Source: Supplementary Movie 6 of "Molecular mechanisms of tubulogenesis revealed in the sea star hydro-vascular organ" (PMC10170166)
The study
The authors use live imaging and perturbations in embryos and larvae of the sea star Patiria miniata to study how hollow tubes form. The organ studied, the hydro-vascular organ, arises as a left and a right tube from mesodermal cells at the tip of the developing gut.

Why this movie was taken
It is part of the basic description of cell behaviour in unperturbed animals, from late gastrula to early larva. All nuclei are marked by H2B-GFP (white), from injected mRNA. The animal is embedded in low-melting agarose at room temperature. Each frame is a maximum projection of a spinning-disk confocal z-stack (3 µm steps), one stack every 5 min; the printed clock is hours:minutes, 00:00 to 41:25. The vertical image axis is the anterior-posterior axis, the horizontal one left-right. Coloured numbers (1 to 9) and lines are manual tracks of single nuclei of the left tube; some colours are used twice. Companion movies track stalk and right-tube cells of the same animal. Scale bar 20 µm.

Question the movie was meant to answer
How do individual cells of the left tube move over time, relative to the anterior-posterior and left-right axes?

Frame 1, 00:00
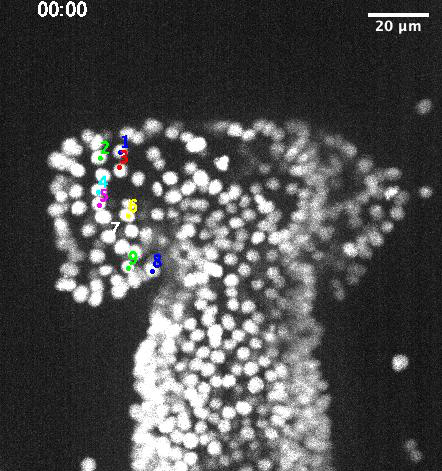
The sea star larva is building its hydro-vascular organ from mesoderm at the blind anterior end of the gut. In sea stars this mesoderm is an epithelium that bulges out on each side as a hollow pouch. The pouches lengthen into tubes, and the left one later contributes to the water-vascular system that powers the tube feet. A tube like this can grow by cell division, by directed migration or by neighbours changing places. Following single nuclei along the anterior-posterior and left-right axes helps separate these, although H2B-GFP reports only nuclei, so membranes and lumen must be inferred.

At late gastrula the outpocketing has already begun. The mesoderm spreads wider than the gut stalk below it, and the left pouch reaches about 35 µm sideways, with a rounded posterior lobe beside the gut. Its nuclei line the margin in a thin layer around a sparser interior, as expected of an epithelium wrapped round a lumen. The right pouch is narrower and dimmer, probably partly because it lies deeper. The nine tracked cells span the left pouch from its anterior part (1 to 3) to its posterior part near the gut (8 and 9). The few isolated nuclei outside are probably mesenchyme cells in the blastocoel.

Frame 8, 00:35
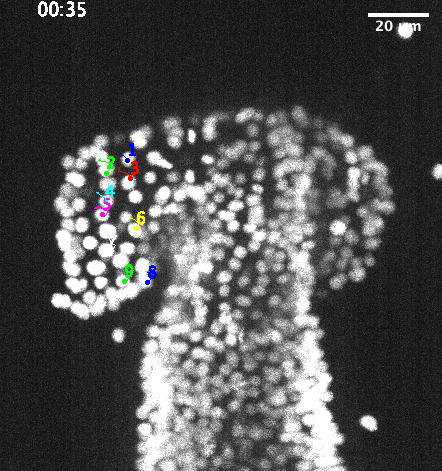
The left pouch moves mainly as a coherent sheet, not as cells crawling independently. All nine tracked cells end about 3 to 5 µm farther posterior with their order kept, and the spacing from front to rear cells hardly changes, so this portion has neither lengthened measurably nor mixed.

Much of the motion may not be growth. A step between 00:10 and 00:20 carries cells 1 to 6 toward the midline while the right pouch and gut change profile, suggesting that the larva turned or tilted in the agarose. In projection, that would mimic movement. Afterwards the tracked cells continue posteriorly more slowly, and cells 8 and 9 end slightly more lateral. The anterior shoulder rounds while the posterior lobe bulges a little, perhaps an early bias toward posterior outgrowth.

By contrast, a loose cell on the right side of the gut travels about 20 µm, probably a mesenchyme cell migrating alone, unlike epithelial cells held by their neighbours.

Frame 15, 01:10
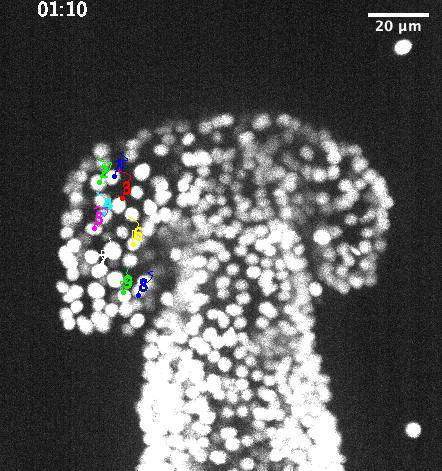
The left pouch keeps pushing posteriorly alongside the gut, and its cells go with it as a connected sheet. After about 15 minutes of near standstill, with only cell 3 stepping early, most tracked cells advance after 00:50, ending about 3 to 7 µm farther posterior. The rounded tip descends about 5 µm and broadens, while the right pouch's posterior edge drops only 1 to 2 µm.

The distance from cell 1 to cell 8 stays nearly constant, so this stretch is being carried along rather than elongating. Cell 1 draws closer to cell 2 as cell 3 moves away, hinting at small local adjustments but not at cells trading places. No tracked cell visibly divides.

Some of this is probably still tilting: the front of the mesoderm also recedes 2 to 3 µm, the gut and right pouch change profile, and most tracked cells shift laterally, against their earlier medial step. A loose cell, probably mesenchyme, meets the advancing tip around 00:50 and can no longer be distinguished; contact and overlap in projection look alike here.

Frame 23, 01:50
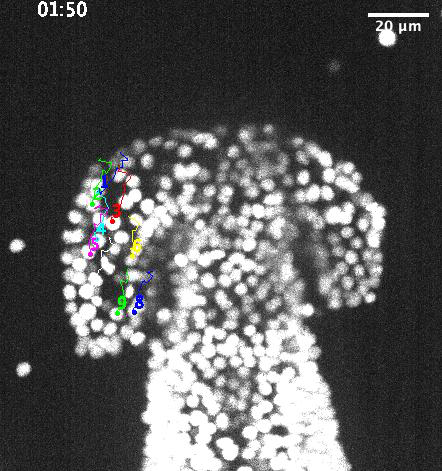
The left pouch is pushing posteriorly past the gut while some of its cells divide. Just anterior to cell 9 an untracked nucleus condenses into a plate and splits at about 01:35; its daughters part sideways to roughly 10 µm within five minutes. Division therefore contributes cells to the growing wall, though this one is oriented across the tube and cannot by itself lengthen it.

Cells along the outer side advance faster than cells nearer the midline. Cells 4 and 5 move about 8 to 9 µm, cell 6 only about 4 µm, so cell 5 draws almost level with it. The sheet is shearing gently, though cells 1 and 8 stay equally far apart. Most of the advance of cells 2 and 5 comes in two steps, around 01:15 to 01:25 and 01:35 to 01:45, which suggests tilting as well as growth.

The tip descends about 7 µm while the front of the mesoderm recedes about 3 to 4 µm, and the whole mesoderm narrows by about 4 µm. Longer and narrower is what cell rearrangement would give, but so could a turn in projection. The right pouch also descends, so extension is no longer clearly a left-sided bias. The nucleus-poor patch anterior to cell 9 lies between the parting daughters, so it is weak evidence for a lumen.

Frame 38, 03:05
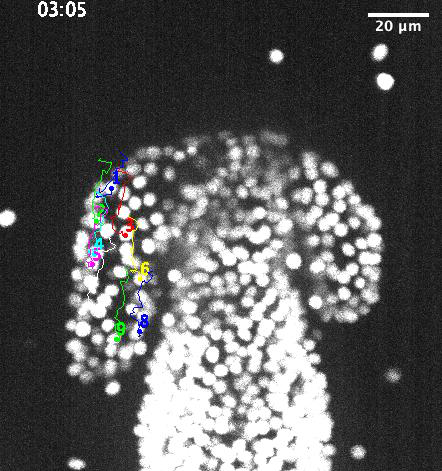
The left pouch has begun to lengthen along its anterior-posterior axis, instead of only being carried posteriorly. Cells 1 and 8 separate for the first time, from about 41 to 47 µm, because rear cells advance (cell 8 about 6 µm, cell 9 about 9 µm) while cell 1 slips slightly anteriorly and medially late on. Most posterior motion occurs from 02:00 to 02:30; cell 5 then stalls while cell 9 continues until about 02:50.

The stretch is uneven: cells 1 and 2 part, as do cells 5 and 9 (by about 4 to 5 µm), but cells 2 and 5 come closer. Cell 6 overtakes cell 5, so the earlier faster outer side was not a lasting pattern. The tip descends about 8 µm, matching cell 9, so lengthening lies behind the tip. In that zone an untracked cell divides at about 02:05, its daughters separating about 10 µm along the body axis. Division can thus add length here, alongside rearrangement or cell stretching; tilt could also contribute, and membranes are needed to weigh them. The right pouch descends only about 4 to 5 µm, again lagging.

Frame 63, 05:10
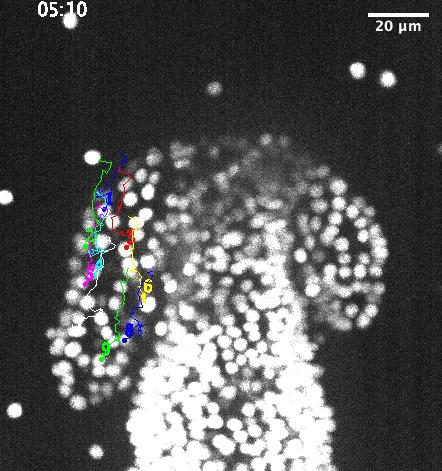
The left tube is swinging outward as it extends posteriorly, so its free end now leans away from the gut. The sheet nearly stands still until about 03:45. By 04:10, cells 8 and 9 step about 3 µm laterally, while cells 3 and 6 shift little sideways; slower posterior movement follows. The tip ends about 9 µm farther back and 6 µm farther out. The right pouch's outer edge holds during that step, so a simple sideways drift cannot explain the bend. The right pouch and gut do change profile, however, so tilting probably contributes.

The separation of cells 1 and 8 falls from 48 to about 43 µm, so the lengthening inferred earlier was not sustained there; cells 1 and 9 stay about 49 µm apart. The tip gains only 2 to 3 µm on cell 9, a modest hint of distal extension. Nucleus-poor space between the outer cells (4, 5) and inner cells (3, 6) fits two walls flanking a lumen, pending a membrane label.

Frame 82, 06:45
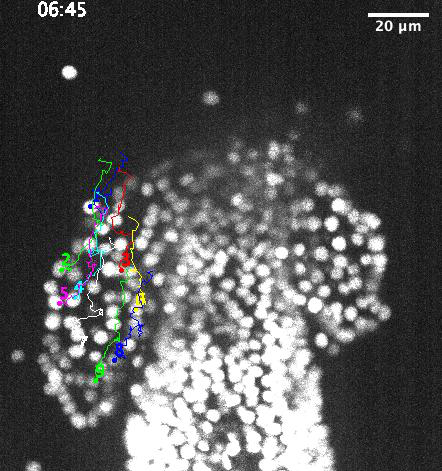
The left tube keeps lengthening, probably because tissue from the midline mesoderm streams into its anterior part. Cells 2 and 3 move about 8 µm posteriorly while cell 1 stays almost level along the body axis, so each ends about 9 µm farther from cell 1. That gap overstates local stretching: in the companion tracks of this same animal (Supplementary Movie 5), stalk cells entering the anterior flank travel posteriorly as fast as cell 2 and keep about the same distance from it. Cell 1 is therefore not moving with the sheet around it. Cells 2 and 9 stay about 38 µm apart, so the tracked part of the wall is mostly carried along while new cells follow behind it.

The tube also widens midway: cells 2 and 5 drift about 8 µm laterally, cells 3 and 6 only about 2 µm. Cell 5 keeps moving outward after its posterior advance slows near 06:15. This could be swelling, but the right pouch changes profile too, so a roll about the long axis may separate walls at different depths.

The tip descends about 6 to 7 µm without gaining on cell 9, weakening the earlier hint of distal extension. Its nuclei ring a sparse centre, consistent with a hollow blind end, but nuclei now occupy much of the midway gap I suggested was lumen.

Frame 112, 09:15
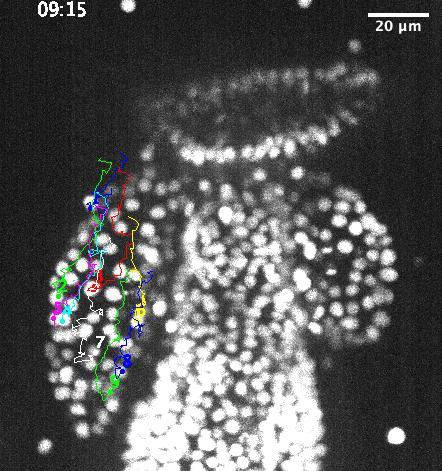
Cell 7 divides in the left tube. Its nucleus becomes irregular and compact from about 07:55 and splits at 08:10; the daughters part to roughly 8 to 9 µm across the tube within about 15 minutes, and the track follows the daughter nearer the midline. So growth here includes proliferation, and cell 7's medial step is its division rather than migration.

The tube meanwhile continues posteriorly. Cell 2 advances about 8 to 9 µm while cell 1 stays put, but the stalk cells entering the anterior flank (companion tracks of the same animal) keep pace with cell 2, so inflow rather than stretching probably supplies the extra length. Cell 3 slides about 9 to 10 µm laterally, mostly from 07:10 to 08:25, nearly halving its distance from cell 2. That fits cells converging between neighbours, or a roll carrying opposite walls in opposite directions. Cell 9 and the tip advance about 4 to 5 µm by 08:25, then retreat by 1 to 2 µm, probably from tilting. A darker cleft now separates tube from foregut.

Anterior to the foregut, a curved epithelium enters the imaged volume as a patch, then broadens to a ring about 75 µm wide; it is probably oral ectoderm near the future mouth, brought in by growth or tilt. Two compact parallel bars of chromatin in the right pouch show anaphase, so its cells divide too.

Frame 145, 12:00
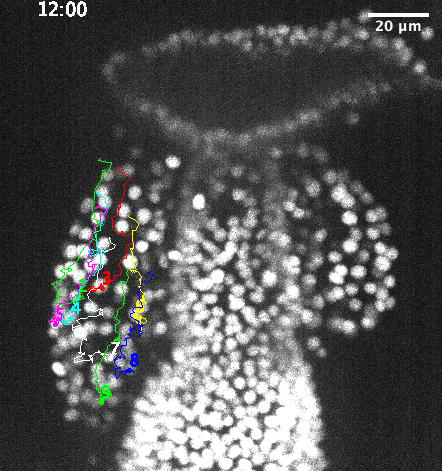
A cell of the left tube appears to leave the epithelium. Cell 1 shifts about 6 to 7 µm anteriorly by 10:10, then by 10:40 sits laterally, clear of the tube margin, and keeps moving away until its track ends by 11:05. Mesoderm in sea stars releases mesenchyme, and in a companion movie of another embryo (Supplementary Movie 3) cells leave the anterior surface of the mesoderm, so delamination is likely, though cell 1 could have been a mesenchyme cell resting on the tube all along. Its earlier failure to move with its neighbours fits either.

The tube itself barely extends now: the tip ends about 4 µm farther anterior and cell 9 only slightly posterior. The tracked daughter of cell 7 moves about 6 µm medially, mostly after 10:40, toward cell 8, and cells 2 to 4 also drift medially while the outer margin holds. Local convergence and a roll both fit.

The presumed oral ectoderm ring widens past 100 µm and dips toward the foregut. That may be early mouth formation, but tilt also changes its outline, and no opening is visible.

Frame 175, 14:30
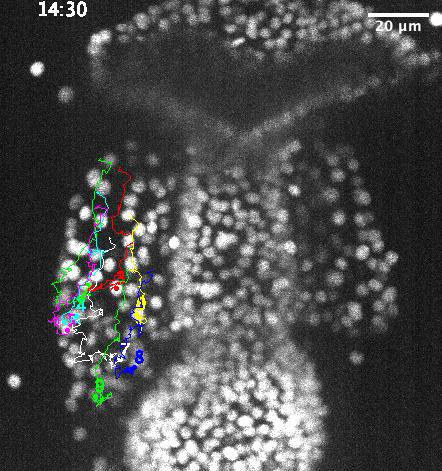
The left tube has paused in its extension and its tracked cells are mostly resettling sideways, although division continues: a nucleus in the anterior part, in what is probably the inner wall, splits at about 12:40. The connected tip ends about 5 µm farther anterior, and cell 9 shifts about 2 µm the same way. Cell 3 drifts about 5 µm medially, mostly by 13:40, and cells 5 and 7 also move medially. This undoes much of cell 3's earlier lateral slide, as a roll or temporary shift would, so its approach to cell 2 was not lasting convergence. The right pouch also changes profile and dims, supporting some rotation.

The clearer change is in the gut and oral region. The presumed oral ectoderm sharpens from a shallow bowl into a V aimed at the foregut, as expected if the two epithelia are being brought together to form the mouth; no opening is visible. The broad posterior gut becomes more distinct from the foregut, perhaps the start of a stomach boundary, though altered depth could produce the same contrast. Loose cells beside the tube are probably mesenchyme.

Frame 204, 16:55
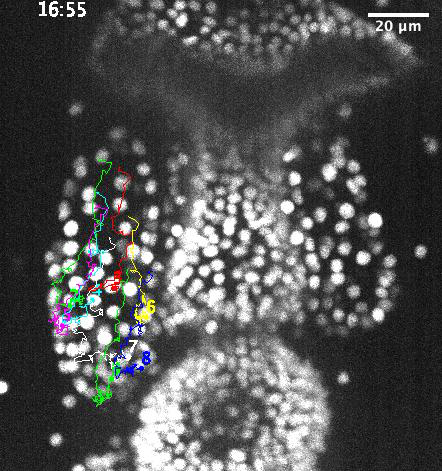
The gut is dividing into compartments while the left tube still gains no length. From about 15:40 a sparse, narrowing band separates the foregut from the posterior gut, strengthening the stomach boundary I suggested; a constriction there would let each region form its own chamber. Posterior gut nuclei increasingly ring a dim centre, probably the stomach lumen. The presumed oral ectoderm changes from a pointed V to a broader funnel whose sides approach the foregut's flanks, consistent with the mouth joining, though fusion cannot be resolved.

In the left tube, a nucleus between cells 5 and 9 divides at about 14:45, so cells are still being added although the tube is not extending. Cell 4 moves about 5 µm medially and anteriorly while cell 5 holds at the outer wall. Cell 9 moves about 6 µm anteriorly and 5 µm medially, but the tube's posterior margin barely moves, so cell 9 no longer serves as a tip marker. Cells may be sliding along the wall, but the right pouch brightens markedly, so rotation or changed depth probably contributes too.

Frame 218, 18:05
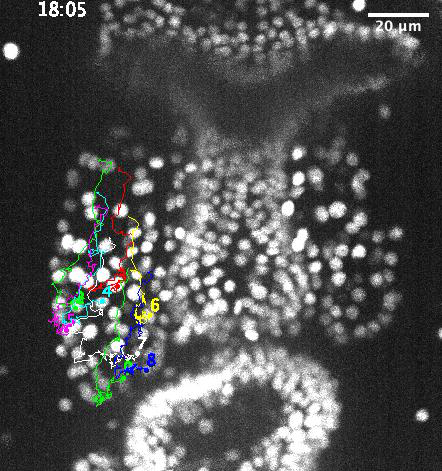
The stomach chamber is probably opening, while the left tube still does not lengthen. The last nuclei over the middle of the posterior gut thin out and are gone by about 17:50, leaving a dark lumen about 35 to 40 µm wide inside a thick wall. The chamber also grows about 7 µm wider, as expected if the lumen is inflating. Nuclei above and below it should still show in a projection, though, so its roof or floor must have left the imaged volume, and tilt contributes. The empty band at the foregut boundary persists, and the funnel of presumed oral ectoderm stays against the foregut without resolved fusion.

In the left tube, a nucleus in what is probably the inner wall divides at about 17:50, its daughters separating along the body axis. The tip nevertheless holds its level, so this division brings no measurable elongation. Cells 4, 7 and 9 drift about 3 to 4 µm medially, cells 2, 3, 5 and 6 only 1 to 2 µm. The right pouch's outer edge shifts the same way across the body, so a small roll or drift explains this better than convergence. Cell 9 nears cell 8, probably through the same motion.

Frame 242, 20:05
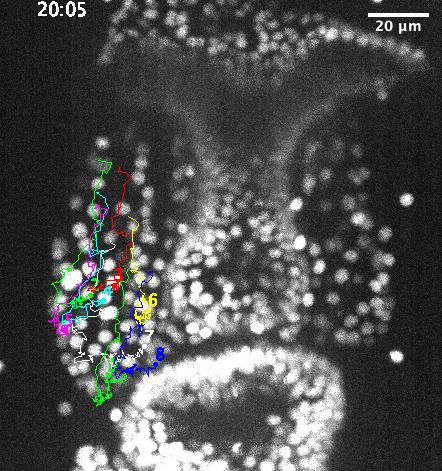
The foregut is probably hollowing or exposing its lumen, as the stomach did earlier. Its central nuclei thin out, mostly after 19:05, leaving a dark core between bright side walls. The presumed oral ectoderm's flanks now curve smoothly into the foregut's sides, consistent with the two joining, though fusion and an open mouth remain unresolved. A depth change probably contributes, since the right pouch also dims anteriorly.

The left tube still does not lengthen measurably at its tip. Its anterior nuclei now form two rows beside a sparse centre, the pattern expected of thin epithelial walls around a lumen. Cells 2 to 6 shift little, but cell 9 steps about 6 µm laterally between 18:25 and 18:45 and stays there, away from cell 8. That reversal means its earlier approach to cell 8 was not lasting convergence, although a tracking switch among crowded nuclei is possible. After 19:45 the stomach's left shoulder rises toward the tube while cell 8 shifts about 3 µm medially and slightly anteriorly, so tilting or gut movement may carry both.

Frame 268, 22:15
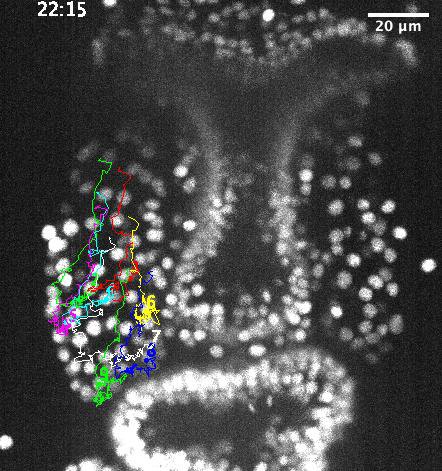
The foregut now probably has a continuous lumen leading toward the mouth. Its central nuclei thin markedly between 20:50 and 21:30, leaving a dark, vase-shaped core that continues from the oral funnel almost to the stomach. The side walls run smoothly into the presumed oral ectoderm with no nuclei bridging the gap, strengthening the case for a joined mouth. Missing foregut roof or floor nuclei still imply a depth change, so neither fusion nor opening is proven. The stomach also widens about 6 to 8 µm, consistent with inflation.

The left tube broadens anteriorly without its tip advancing. Cell 3 moves about 5 µm medially and anteriorly, mostly by 21:10, while cells 5, 6 and 8 shift little. The right pouch's outer edge also moves outward a few micrometres, so coelomic expansion fits better than simple drift, although newly visible lateral nuclei may be mesenchyme. The anterior two-row pattern has filled with nuclei, so it is not secure evidence of a lumen.

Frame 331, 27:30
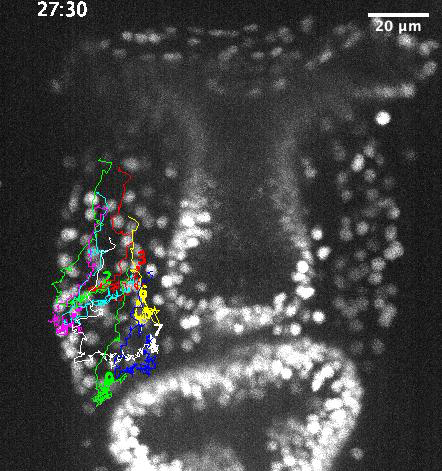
The foregut is inflating into a flask-shaped chamber while the left tube holds its length. Its posterior lumen widens from roughly 25 to nearly 40 µm as the side walls move apart, most clearly on the left. Its scattered posterior nuclei gather into a compact curved floor. This gradual rounding supports real expansion of the hollow foregut I inferred earlier, probably by fluid pressure and wall thinning, though changing depth may contribute. The anterior neck stays narrower, and a nucleus-poor band still separates the floor from the stomach, so no passage between the chambers is visible here. The presumed oral ectoderm loses its central dip and flattens, which could be mouth remodelling or tilt.

In the left tube, cells 2 and 4 cross toward the midline by roughly 7 µm each while cell 5 stays near the outer wall, so wall cells move round or across the tube rather than along it. A slow roll that carries one wall past the other would look similar. Cells 6 and 7 end only about 3 µm farther anterior, and cell 9 barely moves, so there is no sustained lengthening. The right pouch's nuclei now form inner and outer rows beside a sparser centre, consistent with two coelomic walls around a lumen, pending a membrane label.

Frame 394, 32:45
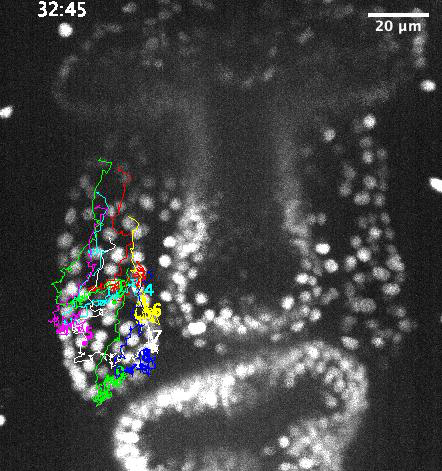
The left tube is reshuffling cells without extending. Cell 2 drifts toward the midline until about 31:00, then gives part of that back as it slides posteriorly. Cell 4 continues its medial crossing by several micrometres and reaches the inner wall near cells 3 and 6. Cells 3 and 6 hold their level along the body until late, then end about 4 to 6 µm farther posterior. Cell 5, long steady at the outer wall, leaves it after about 31:00, ending several micrometres medial and posterior. Cell 9 instead drifts about 3 µm medially and slightly anteriorly, and the tip does not advance, so the tracked region shortens. A tilt could foreshorten it, but cell 5 shifting more than its neighbours hints at local rearrangement, unless its track switched nuclei. More nuclei now fill the distal tube, through depth change or crowding.

The foregut stops widening and its compact floor loosens, so its inflation has probably paused. The nucleus-poor band before the stomach persists. The oral epithelium dips near 30:10, then becomes diffuse, probably with tilt. Bright isolated nuclei come and go around the gut, likely mobile mesenchyme.

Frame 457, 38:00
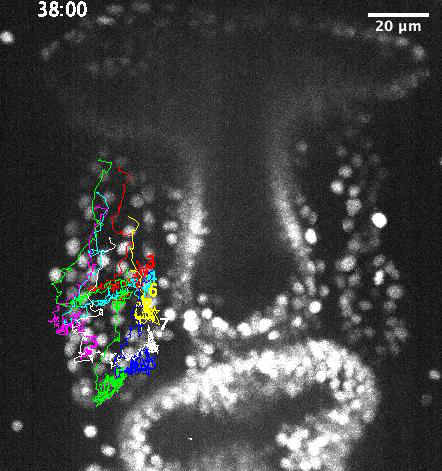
The left tube's inner wall now slides anteriorly while its outer wall moves back. Cell 6 climbs steadily by about 7 µm and cells 3, 4 and 7 by about 3 to 4 µm, cell 7 also stepping about 2 µm medially near the end. Cell 5 moves about 3 µm posteriorly, mostly by 35:20. Uniform drift cannot produce this shear; rearrangement can, but so could a pitch if these cells lie at different depths. This reverses the late posterior shift of cells 3 and 6, so the shortening I reported at 32:45 was not lasting. The tip holds its level and distal nuclei thin out, suggesting changed depth rather than extension.

The foregut floor stays loose until about 36:15, then gathers into a curved layer. By 38:00 a few nuclei bridge the band between foregut and stomach on the left; they may be junction epithelium coming into view, or mesenchyme, and no passage is resolved. The presumed oral ectoderm again slopes smoothly into the foregut.

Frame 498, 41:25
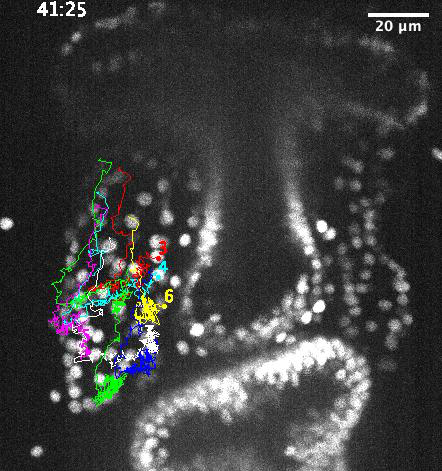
The left tube ends the movie by stretching its inner wall locally, without clear elongation of the whole tube. Cells 3 and 4 edge anteriorly, cell 3 mostly after 39:40, while cell 6 slips back 2 to 3 µm, so cells 3 and 6 separate by about 6 µm. Cell 7 loses its medial step by 38:35, so the inner-wall slide I reported at 38:00 was not coherent. After 40:50 cells 3, 4 and 6 shift medially with the foregut, probably as the larva drifts or rolls. Nuclei at the distal outer margin line up in a single row curving round the tip, as expected of a thin epithelium closing a blind tube.

The foregut stops widening. Most nuclei bridging it to the stomach are gone by 38:35, so they were probably mesenchyme or a change in depth, not a lasting junction.

Overall, the tracked cells made most of their sustained posterior movement in the first nine hours or so. After that they gained no length for the tube, but some, above all cell 4 and the followed daughter of cell 7, crossed it toward the midline by more than 20 µm.

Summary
The left tube forms from a hollow mesodermal outpocketing at the gut tip, its cells held together as an epithelium. From 00:00 to 03:05 most tracked cells travel about 20 µm posteriorly with the advancing tip, and by about 08:20 the tip has gone roughly 45 µm. Cells 2 and 9 stay about 36 to 41 µm apart, so their stretch is mostly transported. Tissue anterior to cells 2 and 3 grows from about 10 to 45 µm by 14:30. Companion tracks of the same animal (Supplementary Movie 5) show where much of it comes from: stalk cells move about 40 µm sideways and 40 µm posteriorly from the midline into the tube's anterior flank by 09:15.

Cells also divide as the tube grows. Separating daughters are visible in or beside its wall at about 01:35, 02:05, 12:40, 14:45 and 17:50, and tracked cell 7 itself divides at 08:10. Their orientations vary, across the tube or along it.

After about 9 hours the tip stalls and its visible edge draws back by about 10 µm by 16:55. Cell 4 and the followed daughter of cell 7 cross medially by more than 20 µm while cell 5 stays near the outer wall until about 31:00.

Meanwhile the stomach lumen becomes visible (by about 17:50), then the foregut's (19:05 to 27:30), with walls running into the presumed oral ectoderm. An open mouth is never resolved.

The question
The movie answers partly. Along the anterior-posterior axis the answer is clear: cells first move posteriorly together (00:00, 03:05), slow by about 9 hours, then hold or drift slightly anteriorly. Cell 3 is about 40 µm posterior at 14:30 but about 30 µm at 41:25. A second larva (Supplementary Movie 8) shows the same sequence.

Along the left-right axis paths diverge: cells 2, 4 and 5 first swing laterally, cells 2, 3, 4, 6 and 7 later move or end medially, and cell 5 remains the most lateral (14:30, 22:15, 41:25). Part of cell 7's medial move is its division. The other sideways movements are less certain, because projection mixes walls at different depths and the larva tilts. Why cells move cannot be read from nuclei alone.

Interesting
1. Cells 4 and 5 start about 4 µm apart, yet are about 15 µm apart by 22:15 and farther later. This could mean neighbour exchange; overlap of opposite walls, a roll or a track switch could mimic it. Moderate confidence. Test: membrane label, three-dimensional tracking and registration to the gut.

2. The left tip advances about 24 µm by 03:05, the right only about 8 µm; the right descends about 5 µm further after 14:30, when the left has stalled. This could reflect left-right differences in timing or signalling. Low confidence: depth differs between sides, and in the second larva the right tube does not obviously lag. Test: measure both tubes in three dimensions in many larvae, then perturb Nodal, which patterns left-right asymmetry in sea urchin larvae [PMC3467216].

3. Cell 1 appears to leave the tube between 10:10 and 10:40. It may be delaminating mesenchyme, or a mesenchyme cell that had rested on the surface; it already moved out of step with its neighbours hours before. Supplementary Movie 3 shows cells leaving the anterior mesoderm in another embryo, so delamination is plausible. Low to moderate confidence. Test: photoconvert single tube cells and image membranes and basement membrane.

